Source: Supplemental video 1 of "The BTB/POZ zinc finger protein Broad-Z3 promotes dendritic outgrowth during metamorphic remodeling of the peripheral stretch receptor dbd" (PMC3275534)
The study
The authors image dbd, a stretch receptor in the dorsal abdominal body wall, in living Drosophila pupae. They describe how it is remodelled from its larval to its adult form, and test what expressing the Z3 isoform of the transcription factor Broad does to it.

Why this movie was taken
It is a control series, without added Broad. C161-GAL4 drives the membrane marker mCD8::GFP (white here) in a subset of multidendritic sensory neurons, including dbd and its neighbour ddaE. The neurons lie along a peripheral nerve; the frames do not label which cell is which. Single panel; the paper's figures have dorsal up and anterior left. Each frame is a Z-projection of a two-photon stack, one every 30 minutes, from 28 to 45 h after puparium formation at about 21 to 26°C. The animal was re-centred under the microscope at 43 h, so the whole field shifts then. No scale bar or printed clock.

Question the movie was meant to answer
What do the cell bodies and processes of dbd and ddaE do during this part of metamorphosis, and when?

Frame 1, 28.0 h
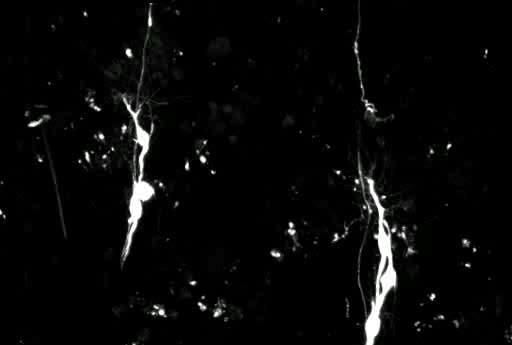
The system is a set of stretch-sensing and other multidendritic neurons being rebuilt while the pupa replaces its larval body wall. In the larva, dbd extends two opposed dendrites along the body wall, where stretch excites them, and its axon carries that signal to the central nervous system. Its neighbour ddaE is a class I arborizing neuron. From other work, steroid hormone signalling prunes larval arbors early in metamorphosis, and surviving neurons later regrow adult ones. This control series will show the normal timing of that remodelling, against which the effect of added Broad Z3 can be judged.

At 28 h, the neurons seem to be between those two states. mCD8::GFP outlines two groups of linked cell bodies, probably in neighbouring segments, each strung along its nerve with neurites bundled at the presumed ventral, axonal end. Their dorsal processes are short, thick and nearly unbranched, but carry sprays of fine, filopodium-like extensions, which suggests early exploratory outgrowth. In one group, a slender neurite arriving from more dorsally ends in a tangled, faintly fanned tuft. This could be a growth cone or a retracting ending; one frame cannot decide. The scattered bright bodies may be pruning debris, perhaps engulfed by phagocytes. Which cell is dbd remains uncertain.

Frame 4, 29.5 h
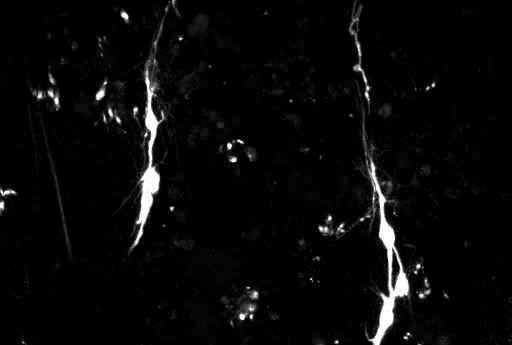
The neurons are reorganizing their dorsal processes rather than adding many branches. In one group, the uppermost cell loses its forked tip within the first hour and becomes a single spike lying along the slender dorsal neurite. The other group's dorsal process also straightens along the nerve. Each reaches only slightly farther beyond its cell body, so alignment outweighs extension; the filopodia are probably testing the neighbouring neurite as a track.

Fine processes now also splay sideways from the lower cells, suggesting that exploration is spreading. In the second group, two cell bodies separate, joined by thinner stalks, probably as the cells shift within the remodelling wall.

The descending neurite loses its tangled tuft but shows no clear net advance or retreat, so its fate stays open. The bright bodies change position between frames, and some cluster around dark centres, strengthening the case for debris inside mobile phagocytes.

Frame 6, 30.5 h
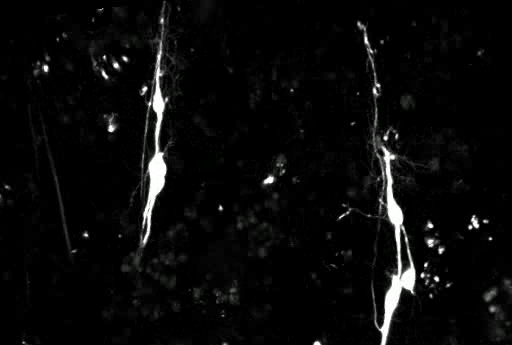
The neurons are sorting their processes, with some extending while others shrink. In the anterior group, the uppermost cell's dorsal process thickens farther along the dorsal neurite, whereas its posterior counterpart makes no net advance. That process ends bluntly, leaning away from the neurite and spraying filopodia posteriorly, which weakens the idea of the neurite as a simple track.

The neurite I called descending now shows a free dorsal end that has drawn closer to the cell bodies, with no soma attached in view. I would revise my picture of a tip arriving from a dorsal cell: it may be retracting or disconnected, unless its upper part left the stack. A fine fibre runs beside each group toward the nerve. The posterior one has been there since 28 h, so it is an established neurite rather than new growth; the anterior one now stands out more clearly, probably by loosening from the bundle.

Beside the posterior group's upper cell, an anterior side branch, also present from the start, met this fibre in the earlier frames and probably belongs to it. Its fork shows again as the bright bodies leave it, suggesting live exploration. Both groups shift dorsally while a faint fibre nearby holds its place, so body-wall movement probably contributes.

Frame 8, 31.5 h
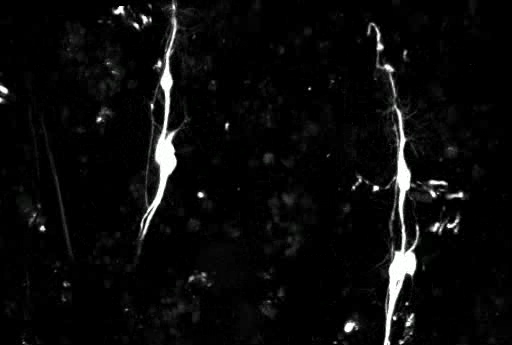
The neurons are strengthening the main dorsal processes while they let other links go. In the anterior group, the filopodial spray moves dorsally relative to its soma, mostly in the first half hour, as the thick shaft follows, consistent with an advancing tip. The posterior counterpart, no longer leaning away, lies along the dorsal neurite and is slightly longer, so my doubt about the neurite as a track loses force.

The posterior group's side cell seems to be giving up its stalk to the upper soma. The stalk kinks, then becomes a short curved process with only a faint strand beyond, while the two somata move apart. Stretch or active retraction could explain this.

The dorsal neurite's free end holds level as the cells shift dorsally, and its shaft buckles into a hook and kink. Compression by tissue movement could therefore explain some of its apparent retraction.

A forked side branch becomes prominent on the anterior group's lower cell. The streaked bodies beside the posterior group are probably debris carriers moving during the scan, not new neurites.

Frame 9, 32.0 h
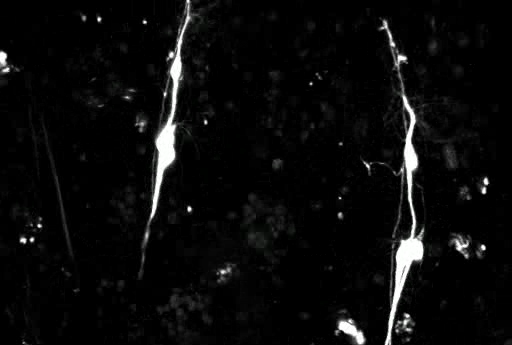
The neurons are withdrawing side processes while keeping their main dorsoventral axis. In the posterior group, the side cell's curved process shrinks within half an hour to a short, frayed stub. The thin strand above it remains, so this looks like active retraction, with the last link not yet lost. The anterior group's forked side branch also gives way to a few fine filopodia, so it was a transient probe rather than a lasting dendrite. The forked branch on the fine fibre beside the posterior upper cell persists, now clear of debris.

The dorsal neurite loses its hook and kink, yet its free end stays level. Taking up that slack shortens its visible path, so compression alone no longer explains its behaviour; resorption is likely, unless part has left the stack.

The posterior upper soma moves dorsally only slightly farther than the lower cell cluster in this half hour, and more than its own dorsal tip. The stalk below lengthens a little while the dorsal process bows and shortens slightly, suggesting soma displacement rather than outgrowth here.

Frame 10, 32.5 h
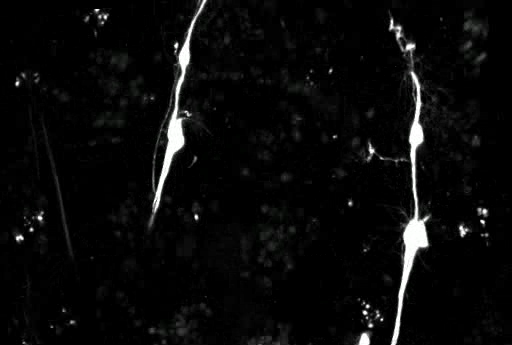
The neurons are clearing the last side connections while the main axis holds. In the posterior group, the strand between the side cell and the upper soma is gone except for a few puncta, so that link has probably broken and its remains are being resorbed. The side cell's frayed stub is now a compact spike, and a fan of filopodia rises on the opposite side of the same cell cluster.

The fine fibre beside the posterior group is no longer distinct, probably zipped back against the bundle; retraction is possible. The forked anterior branch, which met this fibre at 32.0 h, now meets the stalk below the soma, as expected if its parent fibre lies pressed against the stalk.

The dorsal neurite buckles again into a beaded zigzag as the cells advance beneath its nearly level end. The posterior dorsal process keeps almost the same length, so tissue displacement explains most of its rise. Renewed compression probably contributes to the neurite's shortening, though beading also fits degeneration.

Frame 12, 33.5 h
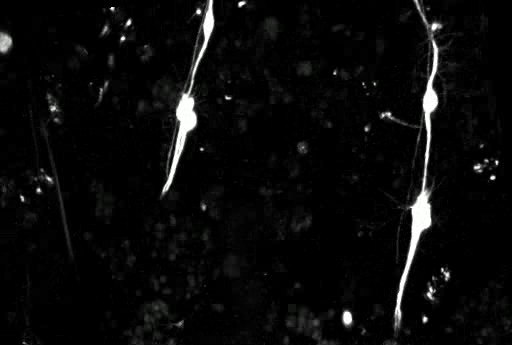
The neurons keep shifting dorsally, and in both segments the upper soma outpaces the cells below, so the connecting stalk lengthens. The nearby faint fibre barely moves, so this is not simple drift of the field. The posterior dorsal process keeps nearly its former length, which makes soma displacement a better explanation than tip growth. Pulling through the neurites or uneven stretching of the body wall could drive it. In the anterior group, two lower somata that overlapped now stand out as separate bulges.

The dorsal neurite straightens within half an hour and its free end leaves view dorsally. That weakens my case for resorption or degeneration: the zigzag was largely reversible buckling, though the neurite's fate is now out of sight.

The fine fibre beside the posterior group reappears, so it had been pressed against the bundle rather than lost. The side branch again meets this fibre, so they probably belong to the same neuron. Its forked tip has collapsed to a small knob, suggesting that exploration there is pausing or withdrawing.

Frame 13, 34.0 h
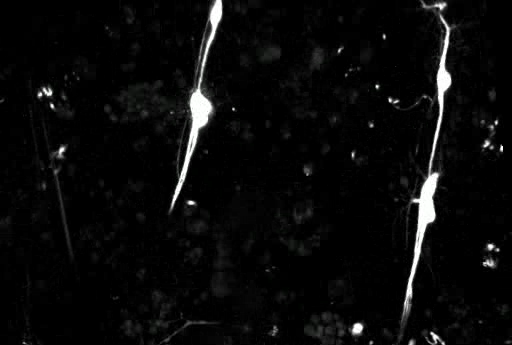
The neurons keep moving dorsally and now also shift posteriorly, while the faint fibre nearby stays in place. The posterior upper soma rises more than the most ventral cell below it, but the stalk stops lengthening, because one cell of the lower cluster moves up with it and protrudes dorsally as a tapered lobe. The clustered cells are therefore probably sliding along the nerve. The dorsal process keeps nearly the same length, and the knob beyond it rises with it. The dorsal neurite bends sharply at this knob, so the advancing cells probably compress it again. In the anterior group, more of the axon bundle is visible ventrally as the somata rise, which could reflect stretching or a change in depth.

In the posterior cluster the filopodial fan has thinned, leaving a short anterior stub. The anterior group's two bulges merge again, so they mark shifting overlap rather than lasting separation.

The anterior side branch is longer and bowed, keeping its knobbed tip as its base is carried posteriorly. That weakens my suggestion of withdrawal; slow growth or drawn-in slack fits better.

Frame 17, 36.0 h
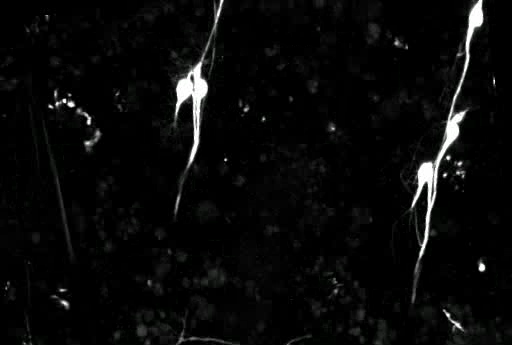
The clustered lower neurons are resolving into separate cells, and one in each group sends out a thick process that ends up pointing ventrally. In the posterior group, the short anterior stub lengthens by 34.5 h, thickens and then swings ventrally by 35.5 h. Its tip moves little as its soma climbs and then peels anteriorly off the nerve, so soma displacement or rotation around a held tip probably contributes, along with growth. The anterior group repeats the sequence slightly later, ending with two somata side by side. This is probably early dendrite outgrowth; which cell it belongs to remains open.

The tapered posterior cell separates from its neighbour along the nerve, supporting sliding. It finishes with a spike leaning posteriorly away from the stalk, which may be the first sign of a second, posterior dendrite. In the anterior group, the paired somata stay level, so the separation differs between segments.

The fine fibre's anterior side branch shrinks to a tiny spur, mostly by 35 h. I was wrong to favour growth or slack: withdrawal fits.

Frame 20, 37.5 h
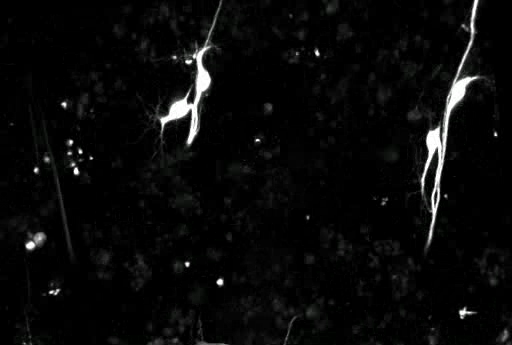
The paired lower neurons are now polarizing in opposite directions. In both segments, the more dorsal cell's process lengthens and bends posteriorly away from the nerve, while its partner's process points ventrally or anteriorly. The posterior process marks the dorsal cell as the likely dbd: in another control series of this study, dbd carries a posterior primary dendrite and its soma is pulled posteriorly at 37 to 38 h. Its ventral partner is then probably ddaE, which becomes a small, bushy arbor in the adult tergite (PMC2762467).

The anterior ddaE candidate peels off, sliding ventrally and anteriorly while its companion stays nearly level, and its tip opens into a growing spray of fine branches, suggesting active exploration. I took the paired somata as a difference between segments; this delayed separation fits a later schedule better.

The posterior ddaE candidate still climbs with its neighbour, their spacing only slightly wider. Its ventral process lengthens by roughly a third as its tip rises less than half as far as its soma, so towing against a partly anchored tip probably adds to growth. The posterior uppermost soma has left view dorsally. The anterior axon bundle shortens in view, more likely through a depth change than retraction.

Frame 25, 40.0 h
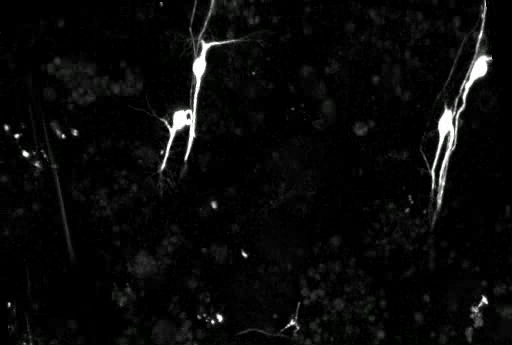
The probable dbd and ddaE neurons are moving from exploration to building main dendrites. In the anterior group, dbd's short posterior hook extends into a straight branch, advancing at a fairly even rate from 38.5 to 40 h, and ends in fine filopodia. Its soma rises only slightly, so this is mainly tip growth. The ddaE candidate's spray resolves by 38 h into a fork. The ventral arm then lengthens and thickens, ending in a filopodial tuft, while the dorsal-anterior arm carries fine branches. Such forking would suit a cell beginning a branched arbor.

The anterior pair separates by about half again its former spacing, approaching the posterior pair's arrangement and supporting the later schedule. The posterior ddaE candidate's soma climbs as its ventral process straightens beside the nerve. Dorsal to this cell, the fine fibre that bears the withdrawn branch's spur swings off the nerve, clearly by 38.5 h. It is therefore an old neurite unzipping, not a new one. The posterior dbd's branch reaches the field edge, so its growth cannot be judged.

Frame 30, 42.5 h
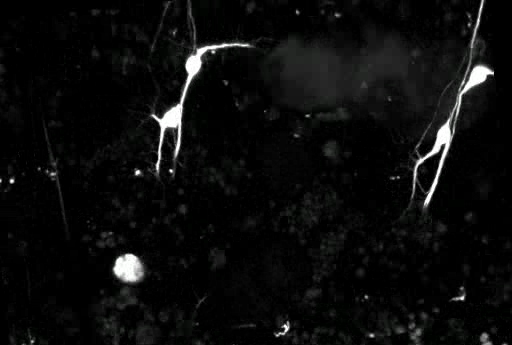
The ddaE candidates are freeing their dendrites from the nerve and laying them on a separate anterior path. The posterior one's ventral process buckles anteriorly by 40.5 h into an elbow, while its far end still touches the nerve. Filopodia sprout at the elbow, a new ventral arm grows from it by 41.5 h, and the old link thins to a thread. A held tip apparently gives way to a branch with its own target, possibly guided by epidermis or developing muscle.

In both segments a fine fibre now lies anterior to the nerve and appears to meet ddaE's filopodia, suggesting a shared track or contact, though the fibre's parent cell is unknown.

The anterior ddaE candidate's upper arm repeatedly extends and shrinks, ending as a frayed stub, so its fork is not yet stable. Its ventral arm holds its reach. The anterior dbd consolidates: its posterior branch thickens, extends further, and now curves directly from the soma, the short shaft between them having been taken up.

A broad, dim body appears between the two segments at 42.5 h, next to the tip of dbd's branch. It is probably muscle or other deep tissue entering the stack, a possible substrate for the dendrite but not shown to be one.

The posterior somata have stopped climbing and slip slightly ventrally, so dorsal displacement no longer explains these changes.

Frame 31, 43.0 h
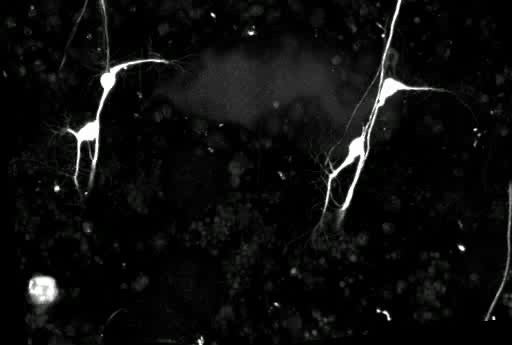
The two probable dbd neurons have built matching posterior branches in neighbouring segments, which points to a shared developmental programme rather than chance exploration. The animal was re-centred here, so the sideways jump is not cell migration. It brings the posterior dbd's branch, until now cut off, into view: a thick, almost unbranched shaft that thins and curves ventrally as a fine filament, probably its exploring tip. When it grew beyond the former field edge cannot be told. The anterior branch keeps about the same reach, with fine filopodia still at its end. A simple, unbranched shaft suits a stretch receptor.

Both ddaE candidates keep exploring. Filopodia are denser around the posterior elbow and the anterior cell's upper stub, although refocusing may reveal more of them. The posterior ventral arm ends in a spreading fan of fine branches, yet the thread to the nerve persists, so that link is not yet released. The posterior thin fibre still reaches the elbow's filopodia, but its anterior counterpart can no longer be followed to ddaE, leaving the shared-contact idea supported in one segment only.

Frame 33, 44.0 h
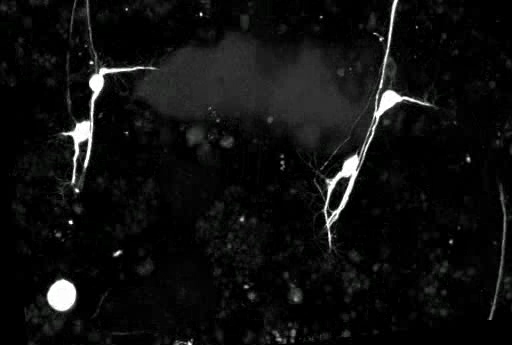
The ddaE candidates are thickening their ventral arms while the dbd branches pause. The posterior ddaE's shaft now fills part of its former fan of fine branches, ending in a small brush. The anterior ddaE's ventral arm keeps its reach but gains a denser terminal spray, so probing probably precedes consolidation.

The posterior ddaE's elbow softens by 43.5 h, when its arm converges on the nerve's visible end and the two meet or overlap, enclosing a loop. By 44 h the arm runs past. I overstated the escape to a separate path: this could be renewed contact or projection overlap.

The posterior dbd loses its curved filament within half an hour, then its branch shortens by roughly a quarter, unless the tip tilted in depth. The anterior dbd branch keeps its length but loses most tip filopodia, suggesting reduced exploration.

The anterior thin fibre again reaches the ddaE candidate, restoring the shared-contact idea in both segments.

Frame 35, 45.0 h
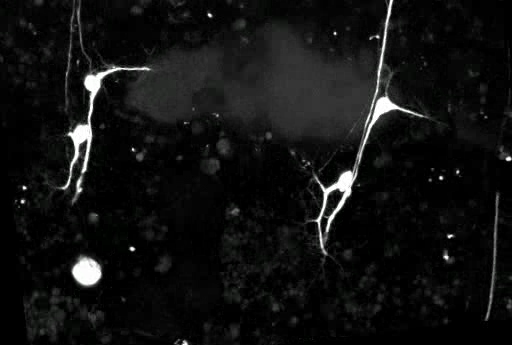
The posterior ddaE candidate is taking on a two-armed form. Its filopodia at the elbow give way to a thickened dorsal-anterior arm, a stub by 44.5 h, opposite the long ventral arm, both joined to the soma by a short stalk. The soma slips ventrally more than its dbd neighbour while the ventral arm keeps nearly the same length, so the stalk's reshaping probably combines branch growth with soma displacement. Two arms here do not mark the cell as dbd: in another control series of this study, the corresponding ventral cell also forks and then builds a bushy arbor, while dbd keeps a simple posterior dendrite. The arm now lies apart from the nerve's end, so the earlier meeting was overlap or brief contact.

The anterior ddaE differs: its upper stub shrinks almost to the soma, while its ventral arm bends anteriorly away from the nerve, ending in sparse fine branches.

The posterior dbd's fine tip reappears by 44.5 h, so I overstated its pause; retraction and regrowth or tilting could explain it. Fine processes between its soma and a faint, ring-like cell body just dorsal to it suggest a weakly labelled neighbour, possibly ddaC, which this driver marks weakly and which can lie against dbd (PMC2762467). The anterior dbd branch mainly thickens at its base.

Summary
The multidendritic neurons dismantle their temporary connections, rearrange their cell bodies along the nerve, and then build new dendrites. At 28 h, linked somata carry short dorsal processes with filopodia, among bright bodies that are probably pruning debris. From 28 to 34 h, the neurons align with the nerve and most side links and probes fail. Until about 33.5 h, the upper somata move dorsally faster than those below while a faint fibre nearby stays put, so tissue movement or pulling stretches the stalks.

From 34 to 37.5 h, the clustered lower somata separate, earlier in the posterior group. The dorsal cell of each pair, probably dbd, then sends an almost unbranched dendrite posteriorly, while its partner, probably ddaE, sends a ventral process. The anterior dbd branch advances steadily from 38.5 to about 40.5 h and nears its final reach by 42.5 h. From 40 to 45 h, the posterior ddaE dendrite bends off the nerve, extends a ventral arm and, by 45 h, adds an opposed dorsal-anterior arm. The anterior ddaE keeps mainly its ventral arm.

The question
The movie answers this partly. Cell bodies shift dorsally from 28 h, most clearly between the 32 and 34 h frames, and the pairs separate between 34 and 37.5 h. The dbd dendrite starts as a posterior spike by 36 h in the posterior segment and a hook by 37.5 h in the anterior one. It is established by 42.5 h in the anterior segment and seen in both at 43 h. ddaE's process starts as an anterior stub at 34 to 34.5 h, points ventrally by 36 h and has clear ventral arms by 42.5 h; two opposed arms last to the end only posteriorly, at 45 h. The cells carry no identity labels. Another control series of the study, where dbd bears the posterior dendrite and the ventral cell becomes bushy, supports these names, as does adult anatomy (PMC2762467). Overlap before about 34 h prevents tracing either cell back to a particular soma at 28 h. Larval pruning was largely over before recording, and ddaE was still reshaping at the end. Some processes left view, and the 43 h re-centring is not cell movement.

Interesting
1. The posterior ddaE's ventral tip stays near the nerve while its soma rises (36–37.5 h), and a thread persists as the elbow forms (40.5–43 h). Towing against an anchored tip may help form the dendrite. Moderately sure. Cutting the thread or tip by laser should change elbow shape or soma movement.

2. A fine fibre present beside the posterior nerve since 28 h unzips from it by 38.5 h and later meets ddaE's filopodia, at the site where the posterior upper arm forms; an anterior fibre makes a similar contact. As an older neurite it could guide that arm, or merely overlap in projection. Low confidence. Single-cell labelling, examination of the original stacks and fibre ablation would test this.

3. Neighbouring segments repeat soma separation and the same simple posterior dbd dendrite, with the anterior pair later, yet the anterior ddaE's upper arm repeatedly collapses. Timing may be locally set, with dbd following a more fixed plan than ddaE. Fairly sure of the lag, unsure of the cause. Imaging several segments for longer, with muscle and epidermis labelled, would test this.

